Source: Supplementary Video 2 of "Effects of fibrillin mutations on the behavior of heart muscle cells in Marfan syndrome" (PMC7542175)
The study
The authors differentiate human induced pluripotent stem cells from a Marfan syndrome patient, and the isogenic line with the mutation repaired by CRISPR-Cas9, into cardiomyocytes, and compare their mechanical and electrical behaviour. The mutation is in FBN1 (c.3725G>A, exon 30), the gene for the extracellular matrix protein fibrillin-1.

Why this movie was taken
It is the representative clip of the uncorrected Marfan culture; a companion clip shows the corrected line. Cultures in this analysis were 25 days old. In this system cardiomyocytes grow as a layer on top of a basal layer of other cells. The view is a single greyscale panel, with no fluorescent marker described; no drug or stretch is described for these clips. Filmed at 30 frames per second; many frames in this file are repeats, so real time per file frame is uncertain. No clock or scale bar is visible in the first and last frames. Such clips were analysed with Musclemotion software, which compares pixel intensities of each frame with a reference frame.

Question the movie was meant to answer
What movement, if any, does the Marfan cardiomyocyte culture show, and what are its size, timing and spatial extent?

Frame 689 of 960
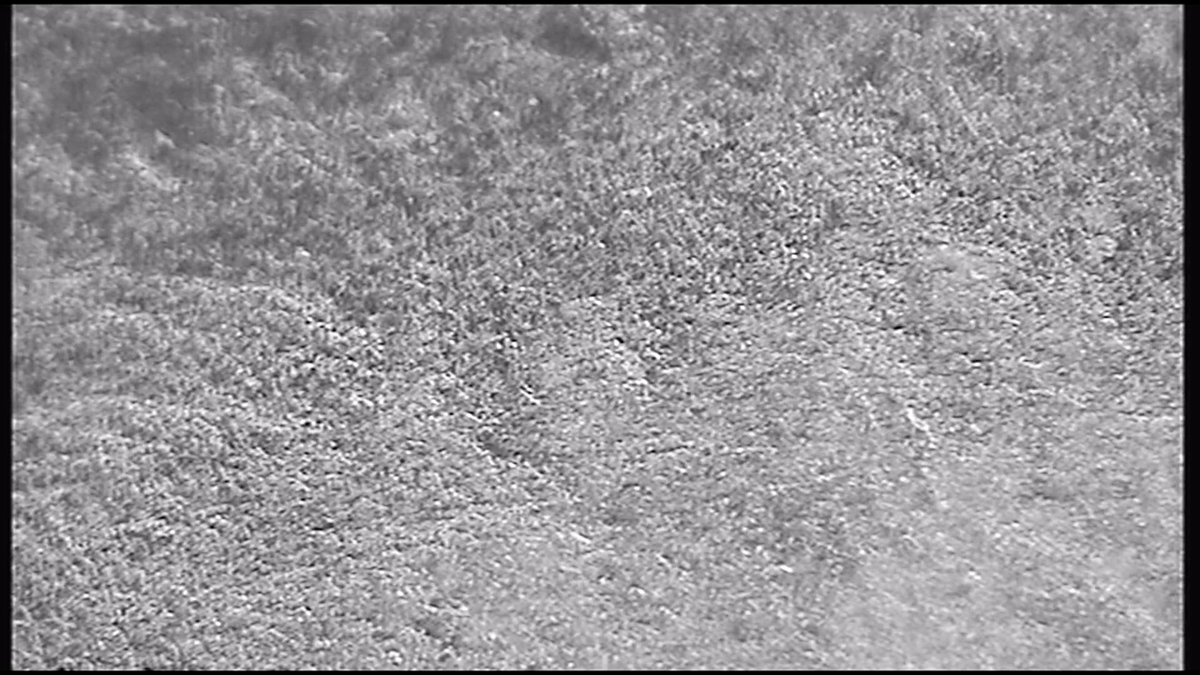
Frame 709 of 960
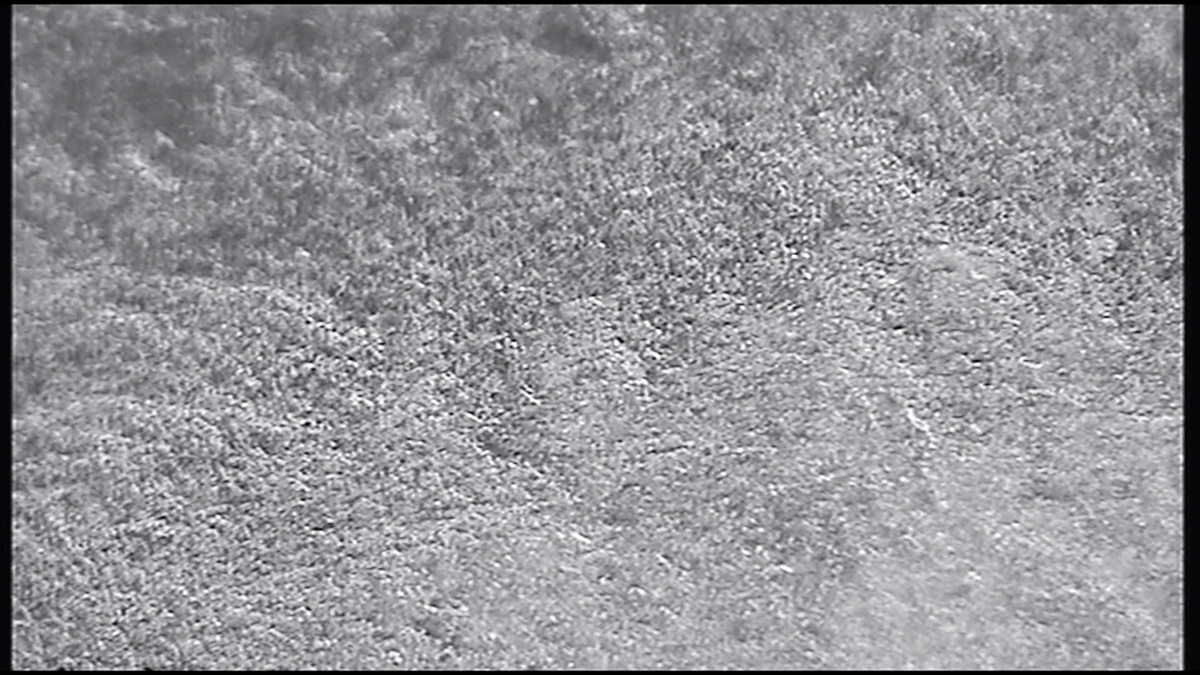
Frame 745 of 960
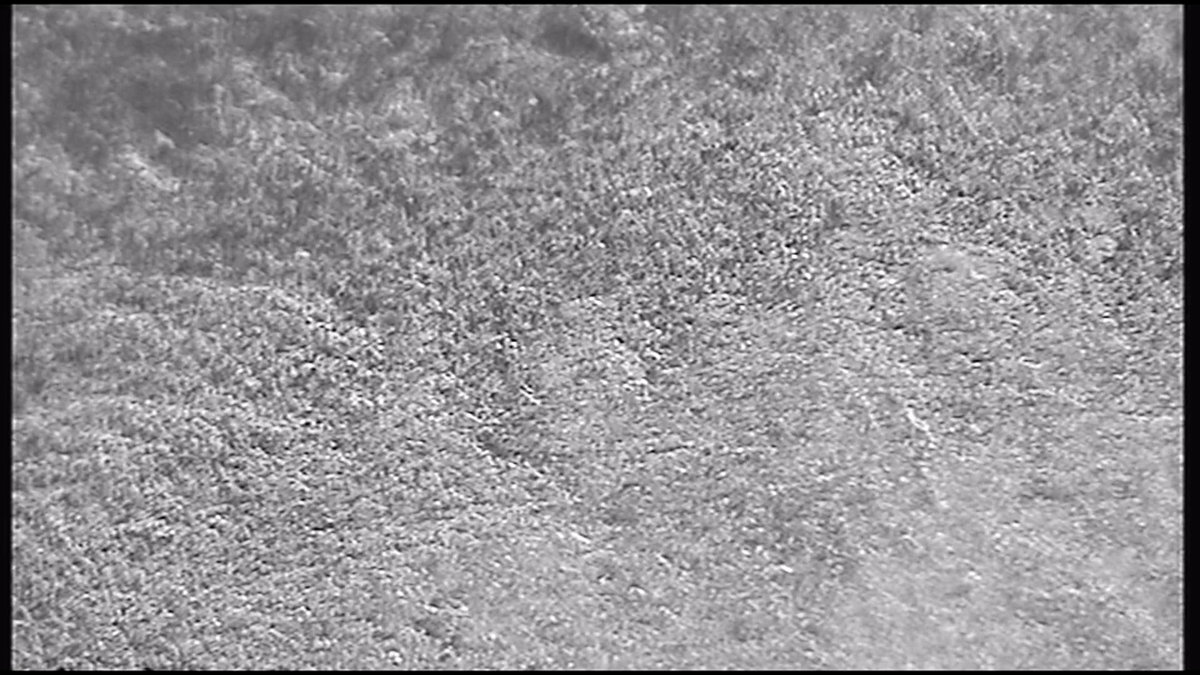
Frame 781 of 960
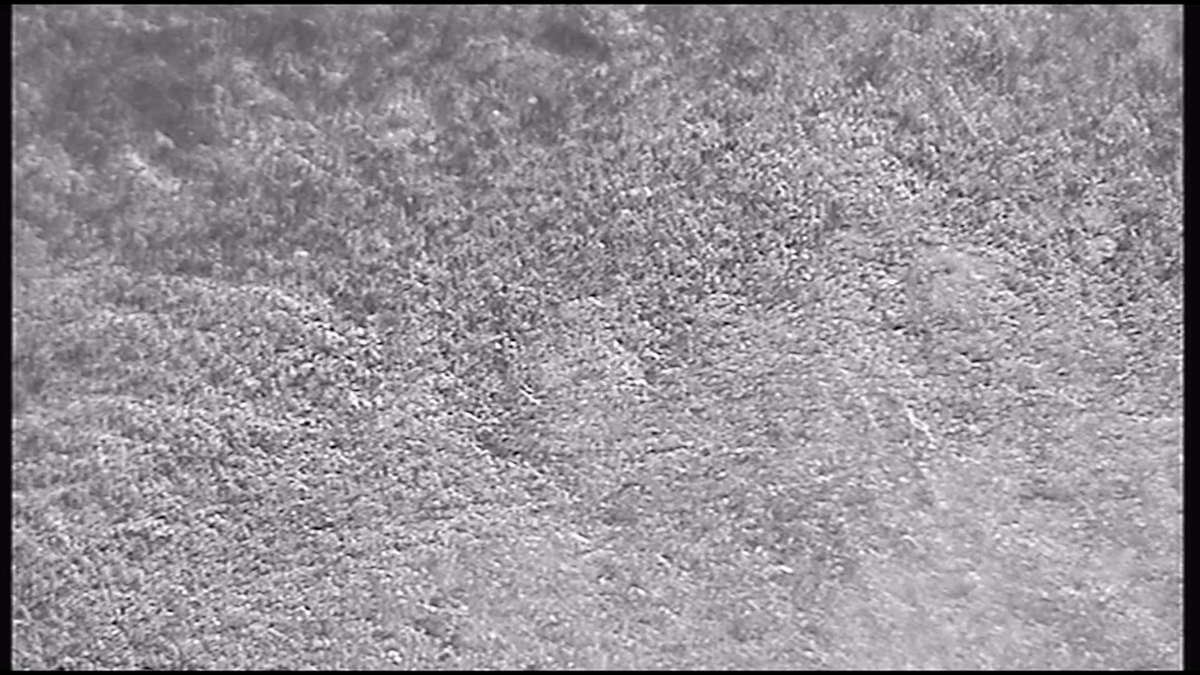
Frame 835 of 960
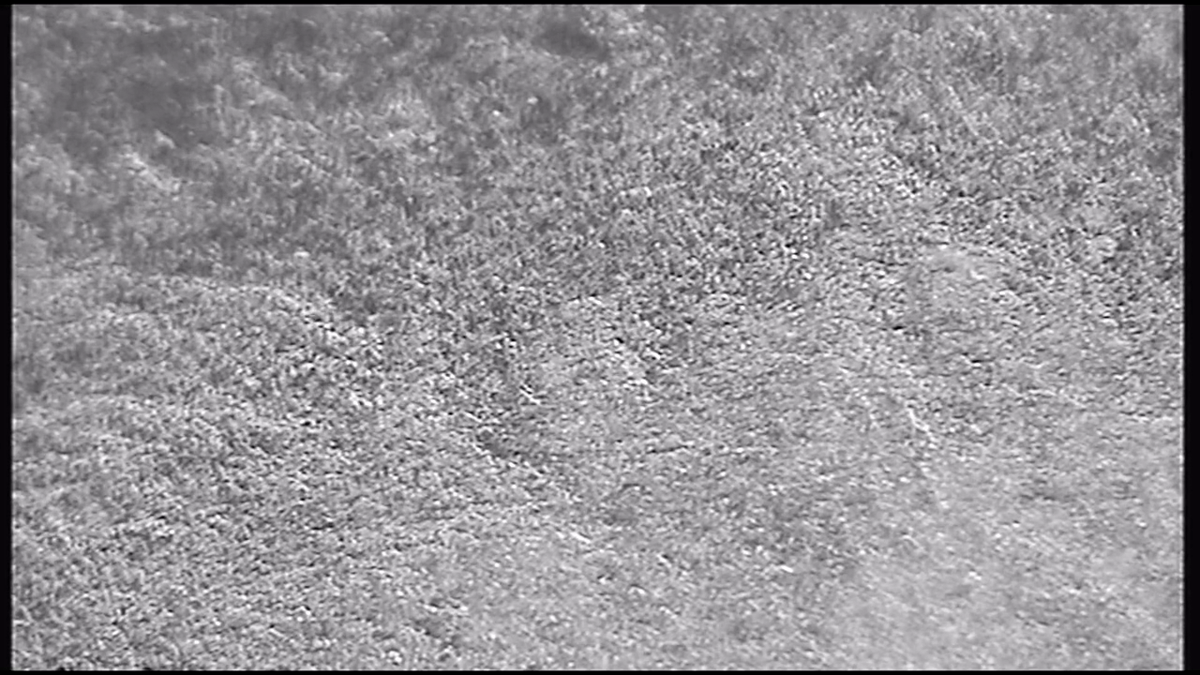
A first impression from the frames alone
The reversal grows over successive beats, more like phase drift between coupled groups than a single pacemaker jump. The early pull drops by roughly 40% at the beat near frame 729, is about a quarter of its former size near frame 839, and has nearly gone near frame 949, where the granular end's lead is largest. A new pacemaker capturing the sheet would be expected to switch the order in one beat and to arrive early at the takeover, yet that beat comes 56 frames after the last, not early. Inference: two groups share one period but their relative phase slides, or the collision line between two wavefronts moves across the view, or one region's conduction or excitation-contraction delay is changing slowly. This is a different explanation from a simple site jump and can be tested.

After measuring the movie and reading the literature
Heartbeat direction flips late, then the lead widens
In one film of a Marfan heart-cell sheet, the right side contracts first for ten beats in a row, then the left side takes the lead within one beat and, unevenly over the next four, pulls further ahead, while tissue between the two ends contracts last, as if two waves were meeting.

What cannot be settled comes first: there is no electrical signal and only one Marfan clip, so cause and generality are untested.

The sheet beats about every 54 file frames, 1.8 s, as in Fig. 4. I timed local strain rather than raw movement, because contracting tissue drags its neighbours. In 10 of 10 beats from frame 183 to 671 the right side leads, by 1.4-2.1 frames. At 727 the order flips, and in 5 of 5 remaining beats the left leads, by 1.0, 1.0, 2.7, 2.1 and 2.9 frames (template fit agrees). Error is about 0.2 frame, and the corrected-line clip never changes order in 14 beats.

So the reader was right that the reversal deepens, but it is a staircase rather than a ramp: more than half the change comes in one beat, then a plateau, a jump, a partial relapse and a further increase. A pure step and a pure ramp both fit poorly.

The early pull fades as described, though its first drop is 17% in the lower-right block and 44-58% further left. It mostly follows lag (r = 0.90 overall, only 0.45 within beats 0-12), so it is not independent evidence of drift. Superposition with fixed timing reproduces three of the five late beats and fails in two. Weakening is not the cause: local strain amplitude is unchanged.

The strongest clue is where contraction comes last. In 7 of 7 beats of altered order (1, 2, 13-17) an inner strip contracts later than both ends; in the other 11 beats none does. This is what two meeting fronts would give, and is one of the reader's own alternatives. A caution: lower-right rows lead the upper right in 18 of 18 beats, so part of that early edge may be geometry or drag.

The reader argued that a new pacemaker should arrive early. At the flip, the right interval is the longest of all (58.3 frames, z = 3.3) and the left is near ordinary (55.6, z = 1.1), which suits takeover from a late driver. But this is one event: of five leftward shifts, only that one shows a clearly late right side.

The source paper shows whole-field amplitude and single-electrode rhythm; no spatial order was found. The nearest known result, PMC8920264, shows opposite-corner translocation through a two-site beat in hESC sheets; PMC9541716 links longer intervals to pattern changes. What is left is a label-free case with a drawn-out transition. No link to the Marfan mutation can be claimed.

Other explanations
1. Smooth phase drift between two coupled groups (about 12%). For: lag deepens after the flip, and two fronts would be seen too. Against: fairly steady lag in beats 3-12, 2.7-frame change in one beat, plateau and relapse; the shift at 2->3 goes the other way (+1.56 frames).
2. One clean pacemaker jump with constant lag afterwards (about 5%). For: one-beat sign flip. Against: lag deepens from about -1 to -2.9, far above the 0.2-frame error; AIC; middle last in 5 of 5 late beats.
3. One driver, with changing conduction or excitation-contraction delay in a region (about 8%). For: not excluded without an electrical signal. Against: sign reverses in one beat with strain amplitude unchanged.
4. Declining force, drift, focus or repeated frames (about 3%). For: displacement peaks shrink late, 1.22 to 0.84 px, and brightness drifts slightly. Against: strain amplitude unchanged, per-beat reference, repeats would move both sides together, control clip stays in order.

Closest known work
NEAREST: PMC8920264 (opened), Dunham 2022, hESC cardiomyocyte sheets on electrode arrays. Same: the start site moves from one corner to the opposite corner through a transitional beat with both corners active. Differs: electrical, settles after 1 transitional beat in the example shown. Left as new: label-free contraction readout, and 5 consecutive beats with two apparent fronts and a deepening lag, in one clip.
PMC9541716 (opened), Nayir 2022, murine cultures on electrodes. Same: longer intervals go with larger activation-pattern changes, explained by another region taking over when the primary site slows. My weaker mechanical version: r = 0.54, leaning on one beat.
PMC9135279 (opened): software defining pacemaker translocation.
PMC7511828 (opened): motion vectors with field potentials in hiPSC sheets; no reversal in the passages read.
PMC12900431 (opened): phase resetting and modulated parasystole; framework only.
PMC8178324 (opened): cluster synchronisation; no reversal in the passages read.

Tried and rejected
Whole-field frame difference and raw displacement peaks mix contraction with drag; their late fall looked like weakening, but local strain shows none.
First strain map included the black borders; edge tiles then dropped.
Pure-step and pure-ramp fits: both worse than step plus further change.
Fixed-timing superposition for the fading: fits 3 of 5 late beats.
'The left front takes the whole field by 949': rejected, the middle or right-centre is still last.
'Every leftward shift follows a late right beat': rejected, clear in only 1 of 5.
Wave speed not attempted (no scale bar); undecoded even frames could not be checked.

